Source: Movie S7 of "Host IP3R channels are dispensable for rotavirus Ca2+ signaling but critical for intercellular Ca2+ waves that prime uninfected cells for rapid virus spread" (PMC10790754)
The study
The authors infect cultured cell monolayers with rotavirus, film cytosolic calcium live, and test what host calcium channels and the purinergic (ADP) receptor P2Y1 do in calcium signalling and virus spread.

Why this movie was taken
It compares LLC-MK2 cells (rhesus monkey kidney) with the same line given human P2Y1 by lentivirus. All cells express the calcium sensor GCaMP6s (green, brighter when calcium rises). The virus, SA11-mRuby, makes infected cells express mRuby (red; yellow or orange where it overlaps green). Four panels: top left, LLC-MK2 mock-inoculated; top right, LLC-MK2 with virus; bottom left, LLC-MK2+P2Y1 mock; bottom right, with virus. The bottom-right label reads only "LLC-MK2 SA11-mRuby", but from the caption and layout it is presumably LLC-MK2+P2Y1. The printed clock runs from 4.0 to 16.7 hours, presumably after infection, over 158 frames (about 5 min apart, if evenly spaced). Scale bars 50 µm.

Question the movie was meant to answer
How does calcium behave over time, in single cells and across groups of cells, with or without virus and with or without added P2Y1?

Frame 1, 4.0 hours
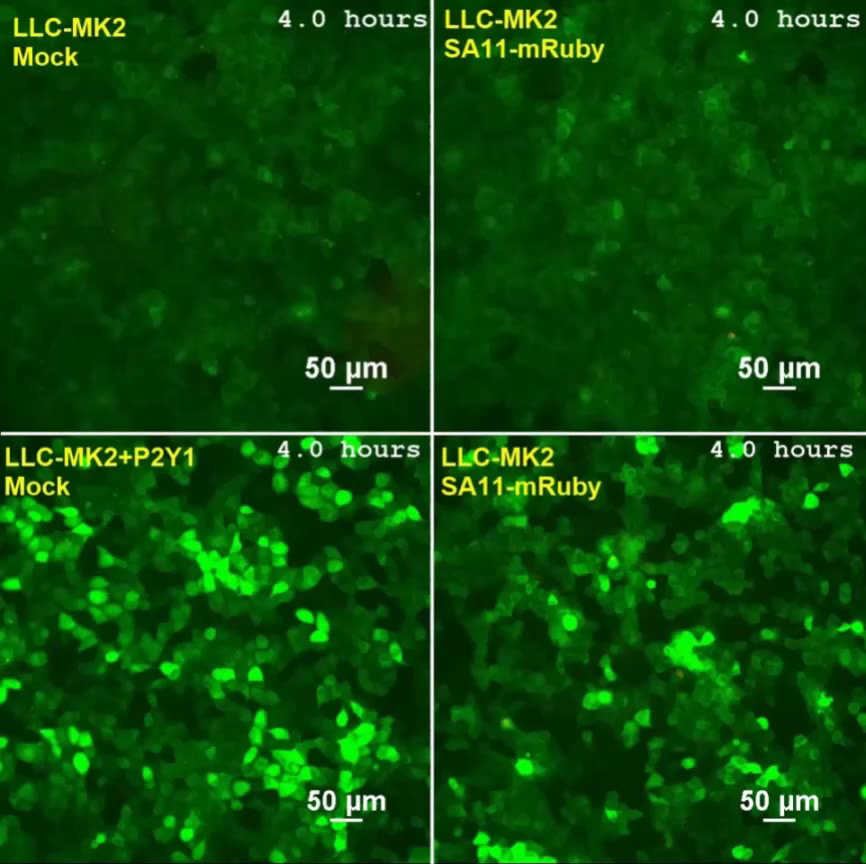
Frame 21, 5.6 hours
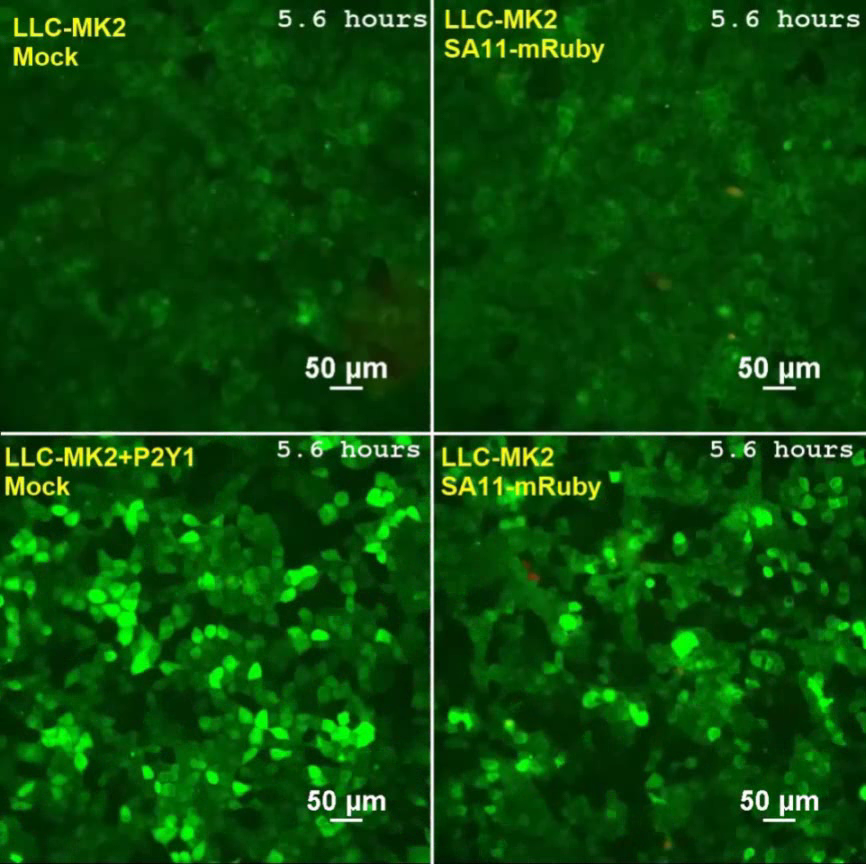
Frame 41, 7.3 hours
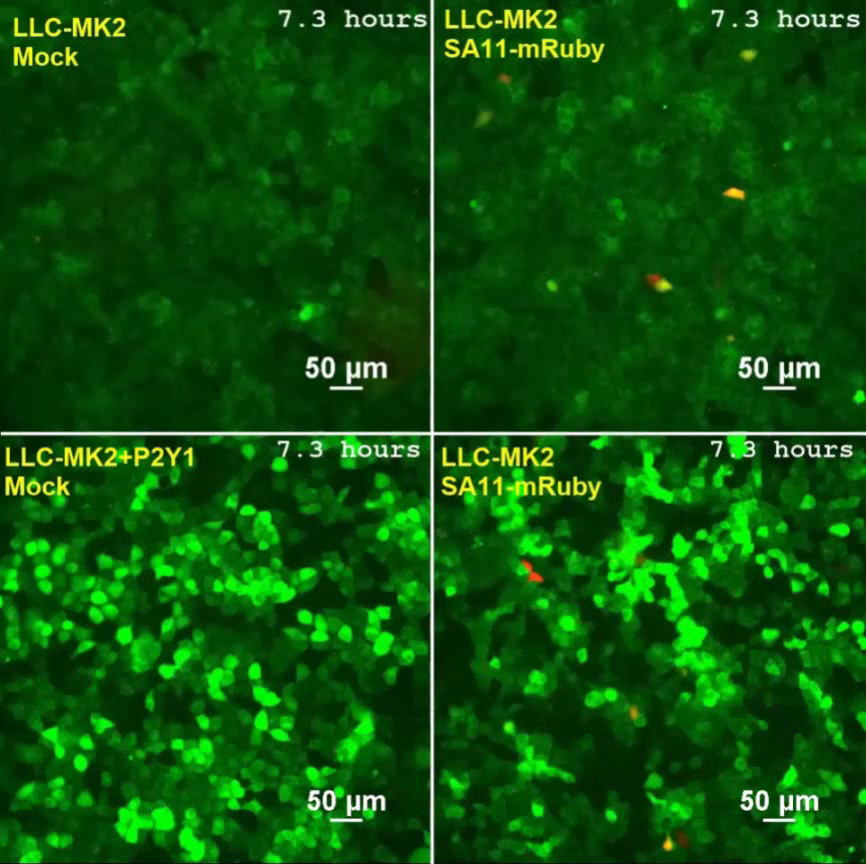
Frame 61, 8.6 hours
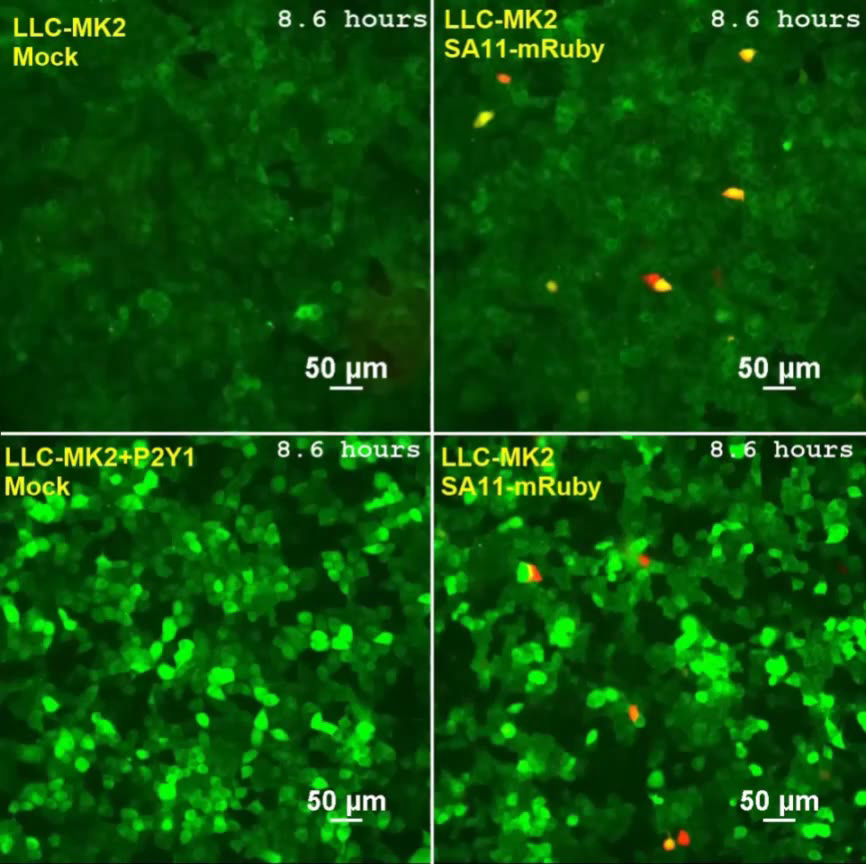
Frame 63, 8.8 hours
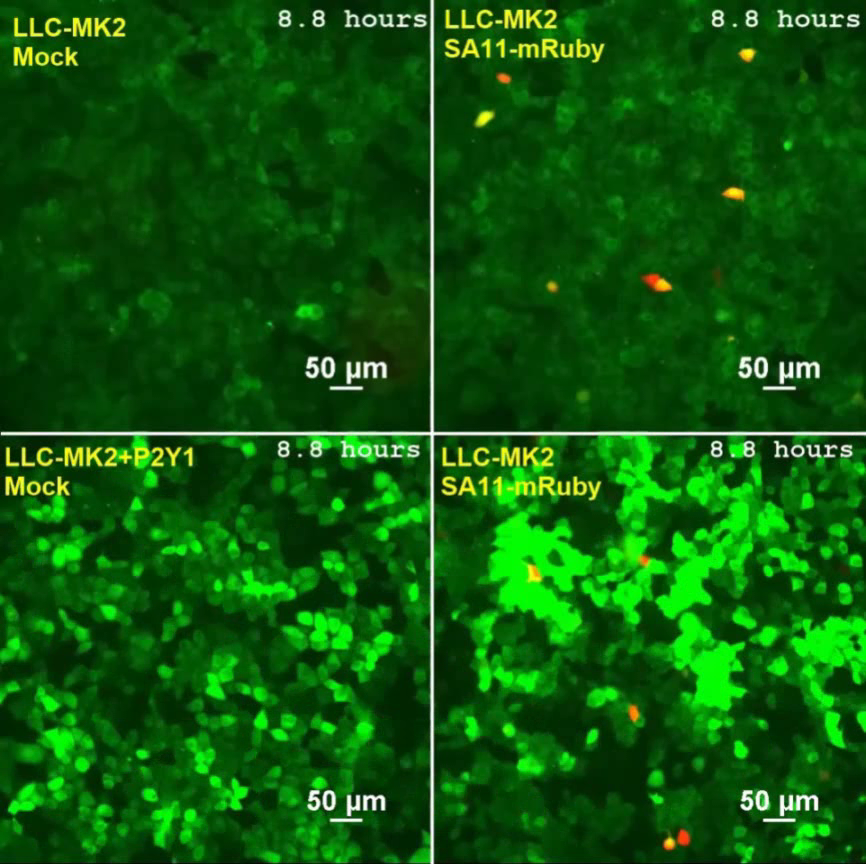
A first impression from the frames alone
Uninfected P2Y1 cells appear to shift from dense small flickers to a sparser layer broken by large group responses. Seen: early sheets (4-7.6 h) look crowded with independently bright cells and small groups, while sheets at about 14-16.3 h look dimmer and sparser between events. The largest mass responses come late, at 12.6, 13.8 and 16.7 h. Inference: if background nucleotide falls as cells recover from handling, P2Y1 could resensitise and ER stores refill, so the sheet becomes quieter but more excitable. Photobleaching could explain the dimming, but would not by itself produce the late saturated groups. A wide flare at 5.9 h means the trend is not absolute.

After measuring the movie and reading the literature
Uninfected P2Y1 cells quieten late; rare mass flashes
In one uninfected sheet of kidney cells given an ADP receptor, spontaneous calcium flicker holds steady for about eight hours and then falls by a third, in 176 of 261 cells, and two very large group flashes come late, but nothing shows that the cells became more excitable.

The claim is that uninfected P2Y1 cells pass from dense flicker to a quieter sheet broken by large group responses, as receptors recover and stores refill. The tests that would settle the mechanism (ADP challenge, nucleotide, receptor and store measurements, replicate mock fields) are not in this paper's movies, and what can be measured goes partly against the claim.

The quietening is real in this one field. From frames 1-40 to 126-157, activity fell in 176 of 261 cell-sized regions and rose in 76; 15 of 16 tiles declined. The field average drops from 0.26 to 0.17 near frame 127. But it is not gradual: between frames 1-40 and 41-100 more cells rose (140) than fell (107), and by fixed brightness the early-to-late fall is weaker, 142 of 261. Bleaching is unlikely: the parental mock panel brightens, the dark background is flat and active cells keep their relative height.

Two late responses, frames 109 and 123, are larger than anything earlier at all four thresholds. The third, frame 158, is not: early frame 6 matches or beats it at two of four. Two late events could arise by chance about one time in nine. The movie also shows one frame per 4.8 minutes where the legend gives 1-minute capture. In Movie S1 mock, all nine group events last one frame, and one-in-five sampling keeps zero to four.

The mechanism does not follow. Activity before frames 109 and 122 was average, not quiet. Outside the mass frames, neighbour correlation is flat, typical groups shrink and more active cells stand alone. On the other side, frames 139 and 158 did follow quiet, and correlation at 25-100 px is slightly higher in the last quarter than the first. Amplitude is flat, but 6-9% of active cell-frames are clipped. After frame 123, participants and non-participants both decline.

My reading: spontaneous activity, probably driven by self-released nucleotide (inferred; spontaneous ATP release is shown in another renal line), runs down for an unknown reason, and rare large waves were caught late. Culture ageing is the nearest rival; the infected P2Y1 panel dips at the end too, but virus confounds it.

The paper reports higher basal signalling in these cells and pools mock spikes over time. PMC11740935 counts waves in mock monolayers of another line. What remains new is the time course in one field: modest, and decidable from the authors' 1-minute recordings of several mock fields.

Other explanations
1. Falling nucleotide, resensitisation and store refilling (first reader): about 12%. For: late quiet, two very large late events, 139 and 158 preceded by quiet. Against: no quiet before 109 or 122; active-cell amplitude flat, though partly clipped. Mechanism untested.

2. Large events leave cells refractory or depleted: about 10%. For: change point 127 follows 122-123; participants in 109 fell from about 0.35 to 0.27, in 123 from 0.34 to 0.22-0.29. Against: the 163 non-participants in 123 also fell, 0.20-0.22 to 0.13-0.15; the average was already lower in frames 101-120.

3. Culture ageing or depleted serum-free medium causes both the quiet and stress-triggered waves: about 20%. For: FluoroBrite-Plus without serum; 15 of 16 tiles decline together; the infected P2Y1 panel falls at the end, 0.240 to 0.167. Against: blob counts steady, 284 to 275. No dying trigger cell can be resolved.

4. Bleaching, focus or display: under 5%.

5. Disturbance shared by both P2Y1 wells: under 5%. Lag correlations -0.15 to 0.16, although the largest pulses (frames 123 and 125) are two frames apart.

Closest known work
Nearest opened: PMC11740935 (passages). ICW counts in MA104 at 8-24 hpi are normalised to the mean count in mock monolayers, so waves without virus are counted there. Left as new: only the late fall of background activity and the late timing of two large waves, in one P2Y1-transduced field.
PMC10790754 (source, opened): higher basal signalling in P2Y1 cells; no time course.
PMC3776935 (passages): MDCK renal cells release ATP spontaneously and show spontaneous calcium rises in 60-s recordings; no ageing trend.
PMC5979391 and PMC2955562 (abstracts only): ATP desensitises P2Y2 at very high dose; repeated ATP reduces glioma responses.
PMC7957961 (original ICW paper): not in the open collection, unread.

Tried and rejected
Bleaching, drift, background change and frozen frames. Steady thinning from the start. Three late events as a robust set; reduced to two. Rising background synchrony as a general trend. Quiet as a precondition for the two largest events. Refractoriness limited to participants. Timing shared between P2Y1 wells. Infected P2Y1 panel as a replicate: rises early (0.12 to 0.24) and is confounded by virus. The area and synchrony measures do detect the obvious waves at mock 109 and infected 125.

